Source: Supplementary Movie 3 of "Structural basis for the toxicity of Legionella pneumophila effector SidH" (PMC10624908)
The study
The authors determine the structure of SidH, a large protein that Legionella secretes into its host cells, and express normal and mutated versions in human cells to test which parts matter for its effect on them.

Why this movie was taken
It is one of three live recordings of HEK293T cells: non-transfected control (Movie 1), wild-type SidH (Movie 2) and, here, SidH with three point mutations (K71A, A117E, R819E) designed to disturb tRNA binding. Cells were plated in a 384-well plate together with the transfection mix, incubated for 24 h by the methods, then imaged on an IncuCyte S3. Grey is phase contrast, used to follow confluence; green is GFP fluorescence, presumably the GFP-tagged SidH mutant (the tag is not stated for this movie). Single panel. The printed clock runs from 0 to 3 days; the methods give one image every 2 h, but the file has 32 frames, so the exact spacing is unsure. Scale bar 400 µm; field 1.75 x 1.29 mm.

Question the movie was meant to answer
How do the number, shape and coverage of the cells, and the green signal, change over three days when this SidH mutant is expressed?

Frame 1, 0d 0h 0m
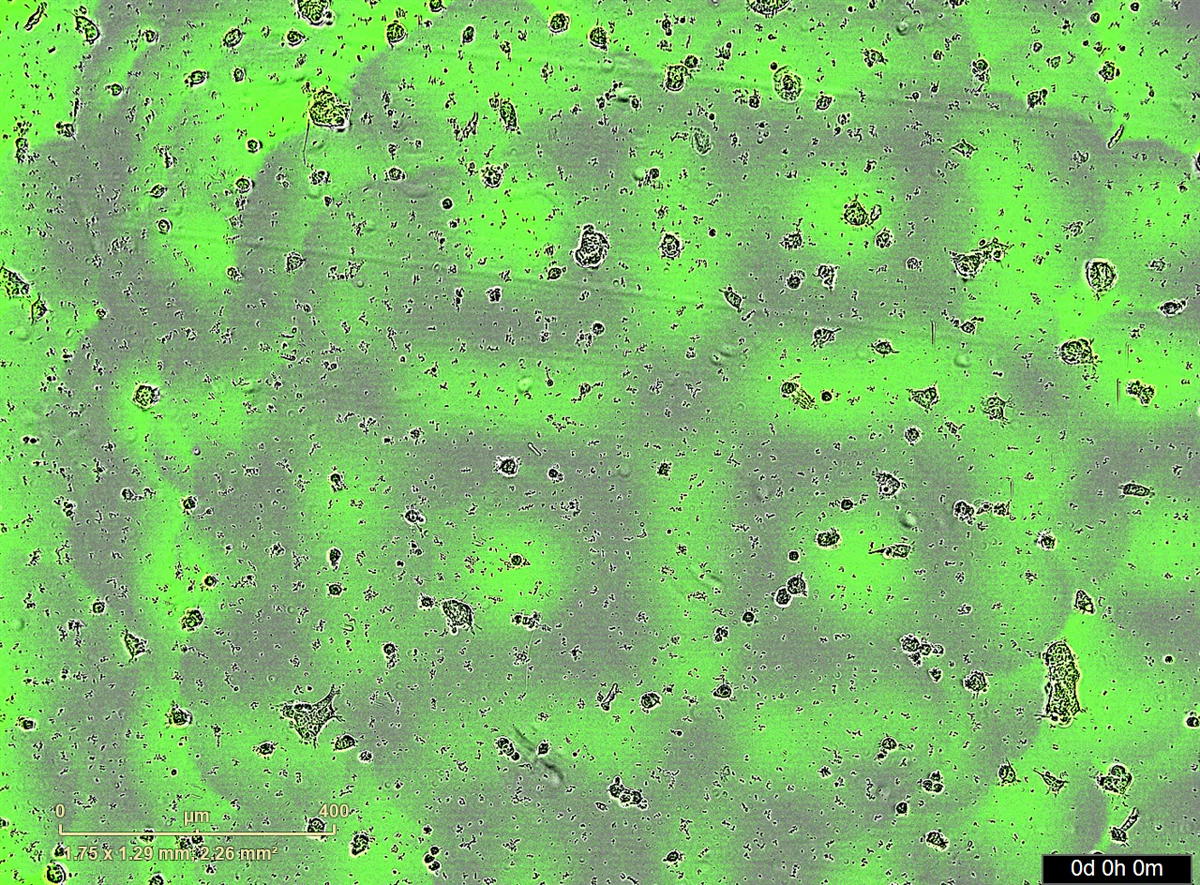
The system is a sparse population of HEK293T cells, human embryonic kidney-derived cells that attach loosely, spread short processes, divide roughly daily in good conditions and grow as patches that merge into a sheet. They take up plasmid readily, and their large T antigen can boost expression from plasmids carrying an SV40 origin. Here the plasmid makes SidH, an effector that Legionella normally injects into its host and later removes with another effector, the ubiquitin ligase LubX (PMC2996335). Transfected cells have no LubX, so SidH can accumulate. The three mutations are meant to weaken tRNA binding; if that binding drives harm to the host, perhaps by disturbing translation, these cells should spread and multiply better than with wild-type SidH.

At clock zero the cells are mostly single or in small clumps and cover about 6 to 8% of the surface. Some are round and weakly attached, while others are angular with short protrusions, so adhesion is under way. The many specks between them are too small to be whole cells; the non-transfected control has them too, though fewer, so they are probably mainly debris, perhaps with some transfection precipitate. The GFP channel shows broad patches that ignore cell outlines. The control starts with similar patches, so they are background, and no cell can yet be called a SidH expresser.

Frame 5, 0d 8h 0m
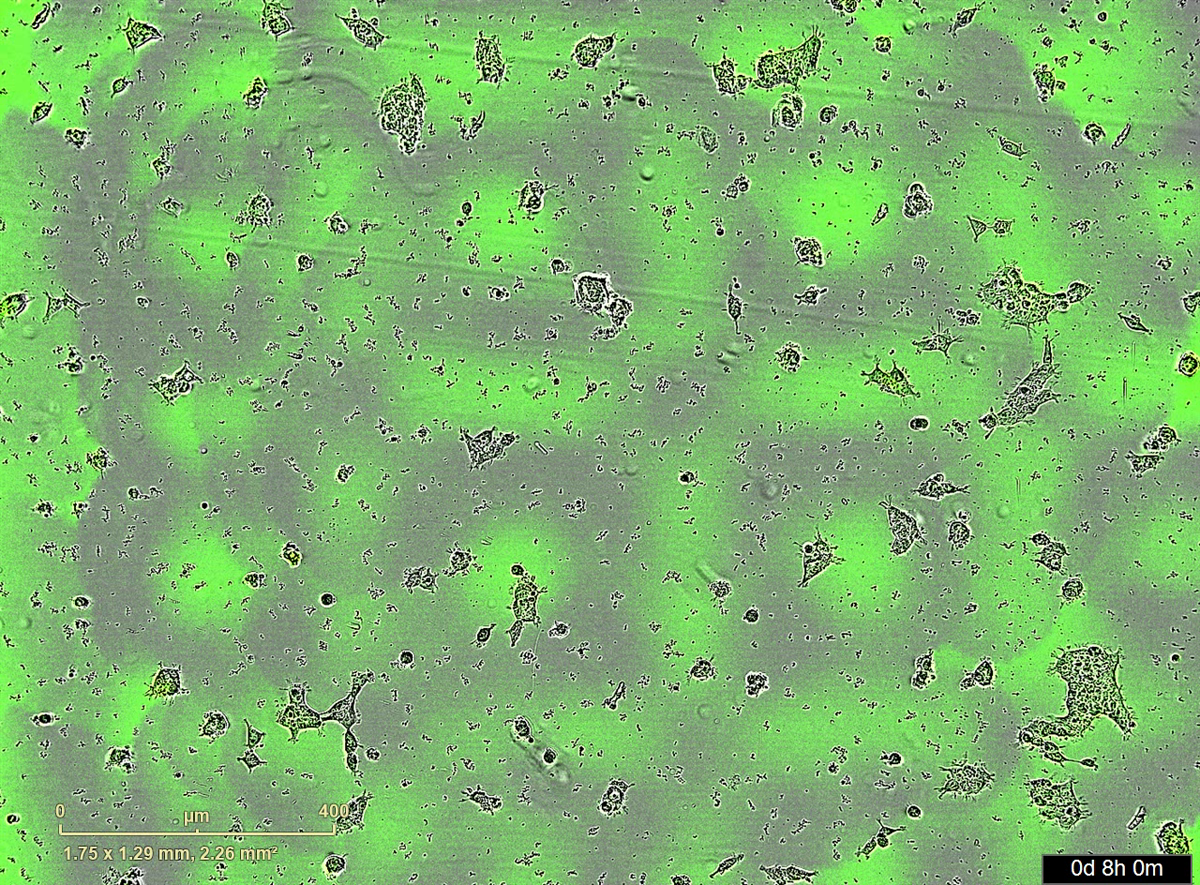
The cells are attaching, crawling and joining into patches, so this mutant has not stopped them from handling the surface normally so far. Many that were round now lie flatter and angular, with spiky protrusions, which suggests that integrin contacts and actin are pulling their edges outward. On the right, a compact clump and an elongated neighbour met between 4 and 6 h and formed one spreading patch by 8 h, and the largest patch, near the lower right, has broadened. The lower-left patch shows the opposing pull: it picked up a neighbour by 4 to 6 h, but at 8 h it is drawn out into lobes joined only by thin bridges, so its cells crawl apart about as readily as they join.

Just above the merged patch, one angular cell appears to give way to a rounded pair and then to two spread cells joined by a thread, probably daughters after mitosis. Still, eight hours is only part of a cycle, so spreading and merging probably account for most of the added coverage. Some cells remain round, perhaps poorly attached, dividing or dying. The broad GFP patches mostly stay put while cells move through them, supporting background; one bright round cell at the right edge is only a possible expresser.

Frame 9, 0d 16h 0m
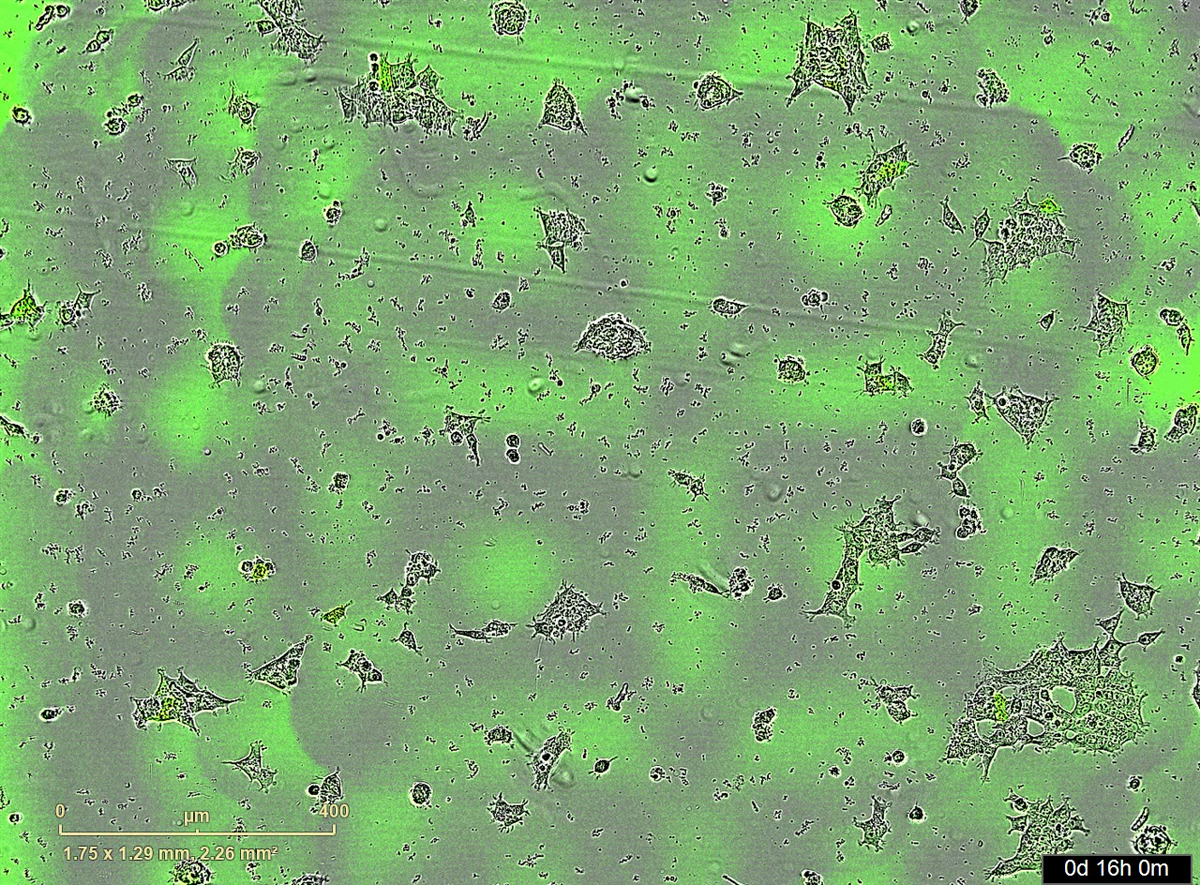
A minority of cells now show GFP confined to their own outlines, so the plasmid is probably being translated into the presumed GFP-tagged SidH mutant. Signal becomes clear from about 12 h in a cell of the upper-right pair, in a cell at the left tip of the large lower-right patch and in a lower-left cluster, then by 14 h at the tip of the patch below the pair. Unlike the fixed background, it travels with the cells. These expressers are mostly spread, spiky and joined to unlabelled neighbours. In the wild-type movie several labelled cells are already round or lobed at 14 h, but with one well each and unknown doses this cannot be credited to weaker tRNA binding.

Patches are growing by spreading, joining and probably division; the lower-right one has absorbed neighbours on its left, enclosing small cell-free gaps. Joining is reversible: the drawn-out lower-left patch had separated into pieces by 10 h, and the merged patch on the right stretched by 10 h, then a cell left it trailing a thin tether at 12 h that was gone by 14 h. This suggests traction outpulled weak cell–cell adhesion.

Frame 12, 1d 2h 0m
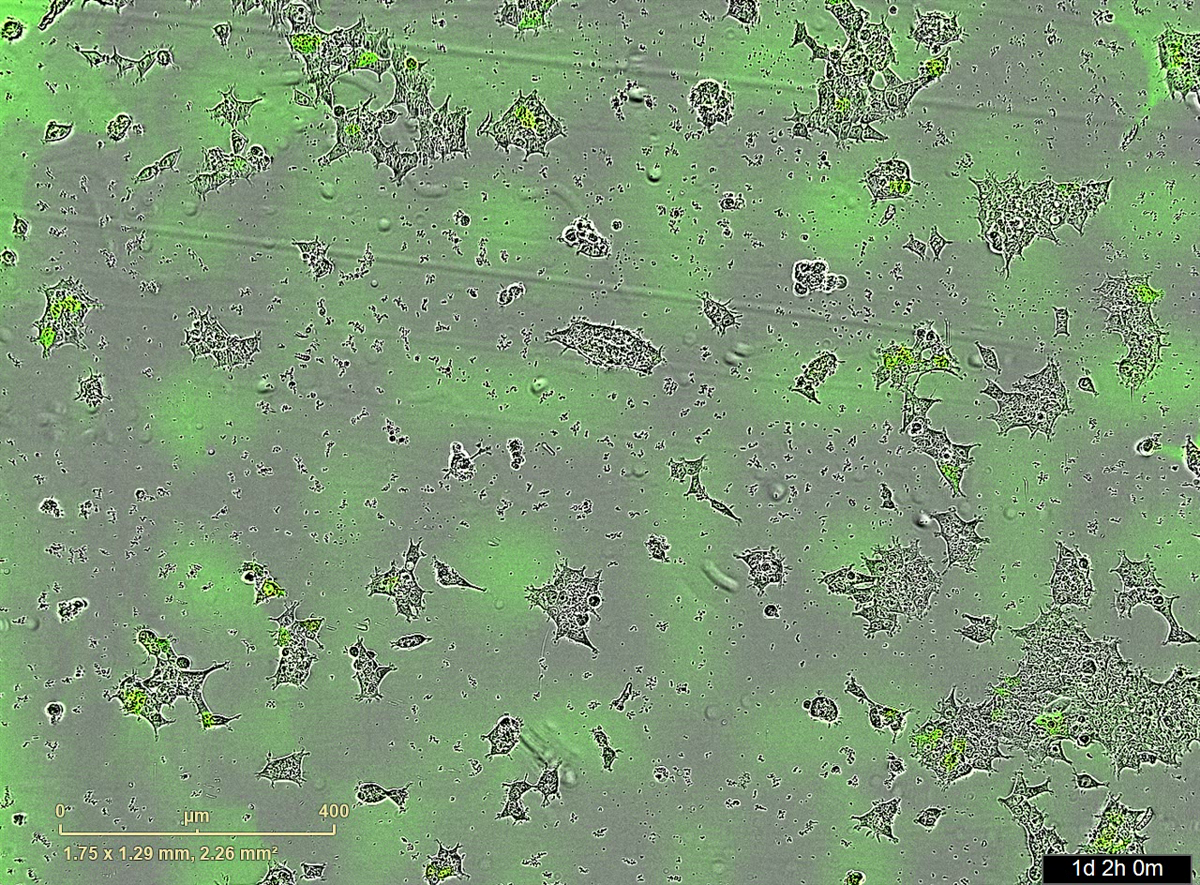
The cells have moved from attaching to expanding as patches, and the presumed SidH mutant is now made in many more of them without visibly stopping growth. The lower-right sheet has closed its gaps and reached the field edge. Crawling and merging contribute: near the right, a labelled pair joined its neighbours by 24 h and linked to a second labelled patch by 26 h. Division probably contributes too, as a round cell below the upper-right patch gave way to two small spread cells between 24 and 26 h.

New labelled cells could reflect late plasmid expression or daughters inheriting plasmid and protein. The background fades as they appear, perhaps from display rescaling, so brightness cannot be read as protein dose. Most expressers stay spread, although one labelled cluster has become compact. A nearby clump without clear GFP turned rounded and lobed, so rounding is not confined to visible expressers; mitosis, poor adhesion or death could each explain it. The clock jumps from 18 to 24 h, hiding intermediate steps.

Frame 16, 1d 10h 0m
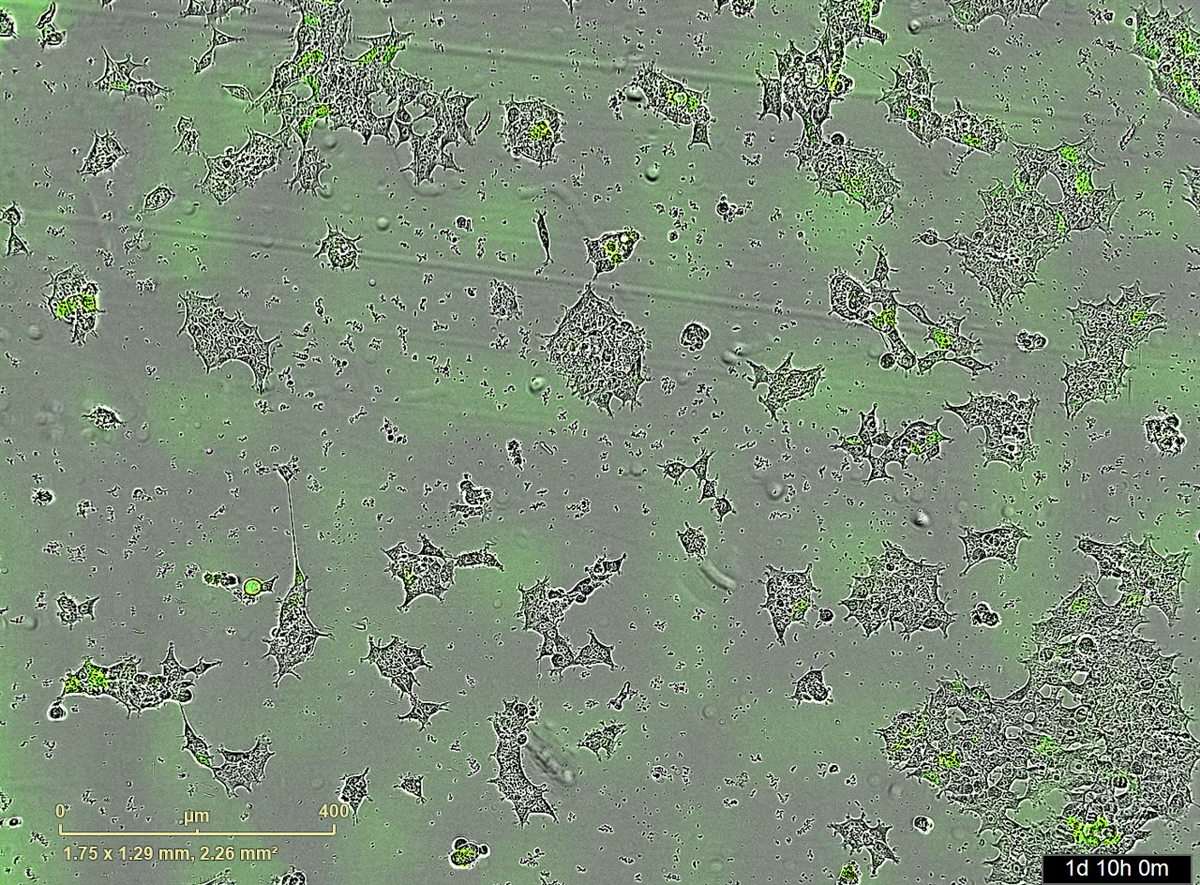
The cells keep expanding as a living, remodelling culture, and most of the rounding seen earlier proves reversible. The lobed clump on the right stayed rounded to about 32 h, then put out processes and joined the labelled patch beside it by 34 h. The compact labelled cluster below it had already respread by 30 h. This weakens death as the explanation for both, and argues for delayed adhesion, perhaps with division inside the clumps. Another clump, above the central patch, flattened and became clearly labelled, so expression does not prevent spreading.

Patches still pull apart: the two labelled patches that linked at 26 h were drawn out, joined by only a thread at 32 h, and separate at 34 h. In the lower-right sheet a large gap opened, then mostly closed by 34 h as cells moved in and probably divided.

One lower-left expresser differs: it is round, smooth and bright beside small round bodies. It may be dying, perhaps from SidH or transfection stress, although mitosis is not excluded.

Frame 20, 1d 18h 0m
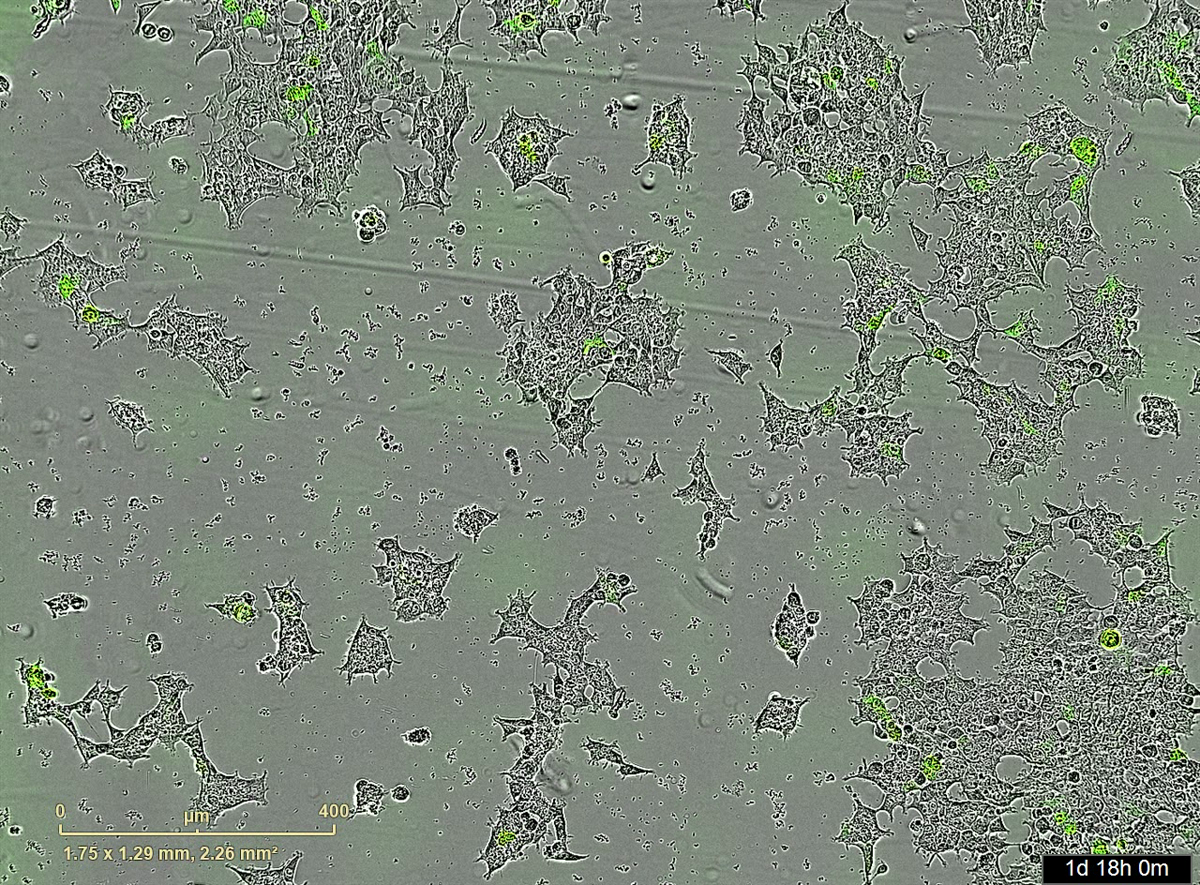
The cells are now closing the spaces between patches, so the culture is shifting from scattered islands to connected sheets, and coverage rises from about 26% at 34 h to 35% at 42 h. Above the lower-right sheet, a separate patch sent thin bridges to its neighbours by 38 h and was continuous with the sheet by 42 h. The upper-right patches likewise fused into a network. The broader coverage and denser packing probably require division as well as migration. Labelled cells take part: one mid-right pair of clusters contracted at 36 h but had respread by 38 h.

A few bright expressers behave differently. A large round one stands on or in the lower-right sheet from 36 to 42 h, too long for ordinary mitosis, which usually takes about an hour. It has no labelled predecessor: at 34 h only an unlabelled round cell lay near this spot, so a loose, already rounded expresser may have settled there. Detachment, mitotic arrest or early death could explain its shape, with SidH only one possible cause. The brightest upper-right expresser, spread at 36 h, is rounding up by 42 h, and a labelled cell above the central patch is a small round bead at the patch edge by 40 to 42 h.

The lower-left round expresser is still round at 38 h beside a separate labelled spread cell, then lies among a small group of cells at 40 to 42 h, so its fate stays open.

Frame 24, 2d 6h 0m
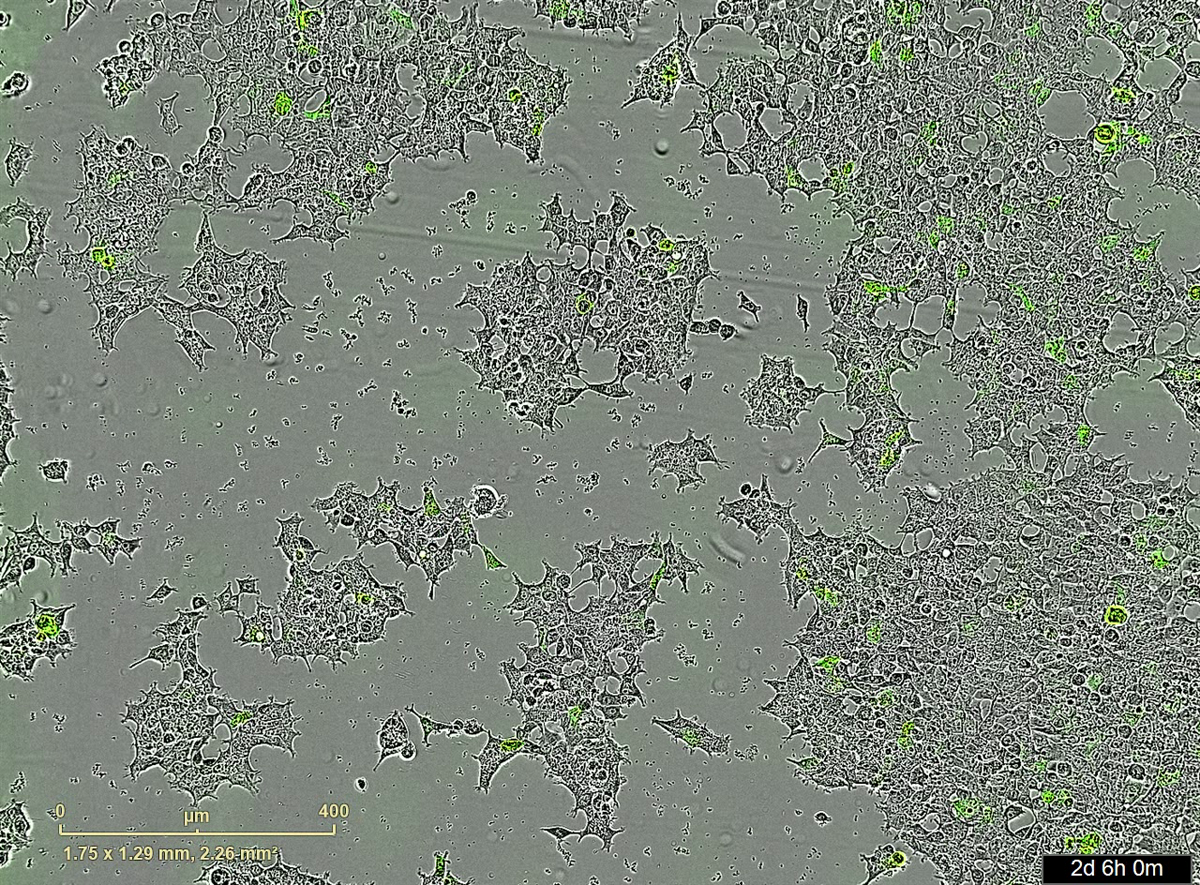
The HEK293T culture is now filling in as well as fusing, and division is probably driving much of this, because cells pack more tightly while the sheets still advance; coverage climbs from about 35% at 42 h to 55% at 54 h. The lower-right sheet nearly closed its internal gaps and by 54 h had absorbed the separate patch at its left edge. Thin bridges to the upper-right network, already present at 48 h, are broader by 54 h. On the left, patches are thickening into islands but much surface remains free. The clock skips from 42 to 48 h.

Most expressers sit within these sheets, many faintly labelled; plasmid and protein dilution by division could explain that, though display scaling could too. The large round expresser in the lower-right sheet is still undivided, bright and roughly round at 54 h, some 18 h after it first appeared. This excludes ordinary mitosis, and its retained GFP argues against lysis; arrest, slow death or a detached cell resting on the sheet remain possible. The upper-right expresser that was rounding at 42 h is fully round by 48 h and stays so to 54 h, a clear case of a spread expresser losing its shape. Perhaps the highest expressers suffer, but unlabelled neighbours keep expanding, so overall growth cannot show that the mutant is harmless.

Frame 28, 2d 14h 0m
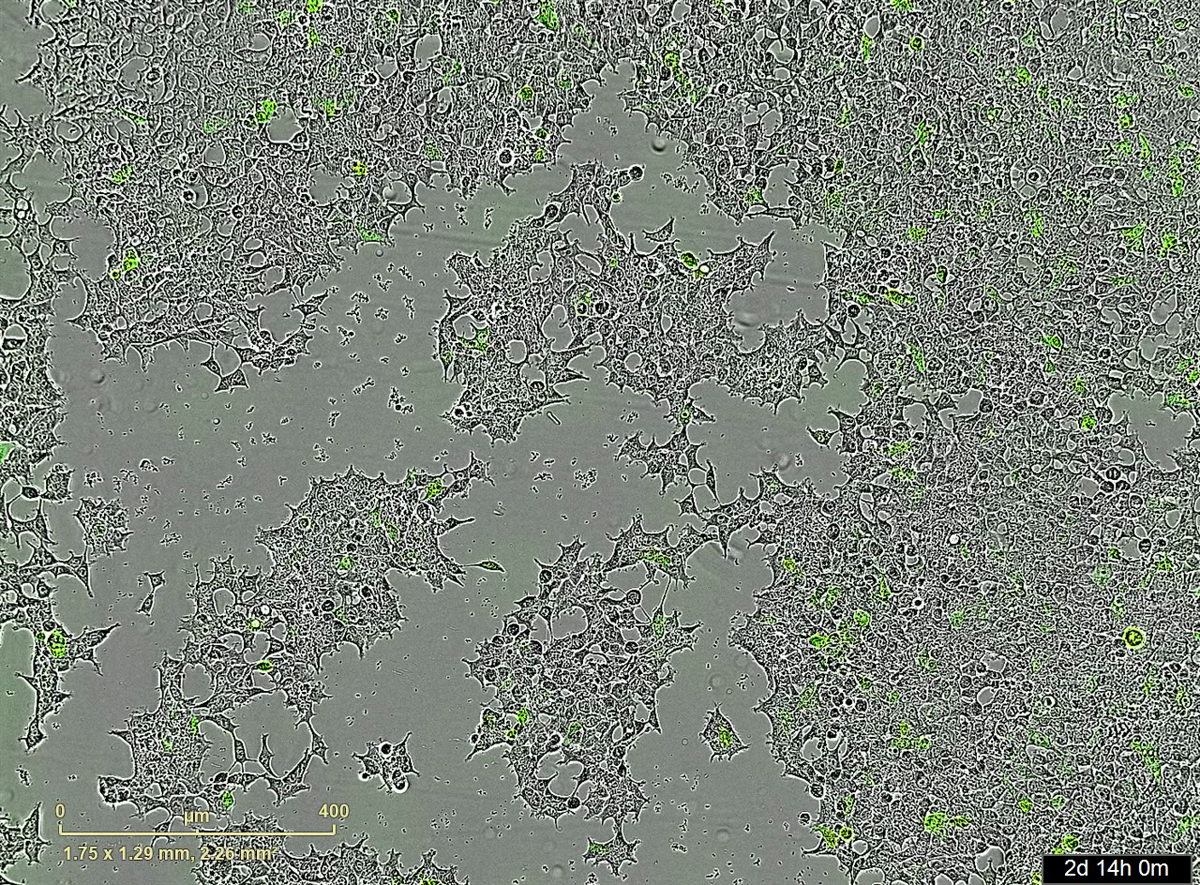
The HEK293T islands are now linking into one connected sheet, probably as division adds cells and the edges crawl into free space, and cells cover about 70% of the surface by 62 h. The upper-right network and lower-right sheet have become broadly continuous. To their left, a compact patch already tied to the network by a thin process met the central patch by 58 h and connected it to the network by 62 h. A smaller patch below it touched the lower sheet through fine processes at 60 h. Edges thus make contact by protrusion first and broaden afterward. Tension persists: gaps keep opening inside the central and lower-middle patches, and an island left of the lower-middle patch pulled in until many of its cells were round at 56 h, then respread and joined its neighbour by 58 h. Rounding within 2 h steps is therefore often contractile or mitotic rather than a sign of death.

Most expressers remain spread within these sheets. The large round expresser in the lower-right sheet is still round, bright and undivided about 26 h after it appeared, which favours long-lasting arrest or detachment over rapid lysis. The upper-right one was round to 56 h and absent as a large round cell at 58 h, with spread labelled cells and small bright bodies in its place. It may have respread, divided, broken up or floated off, so a shared fate is not supported.

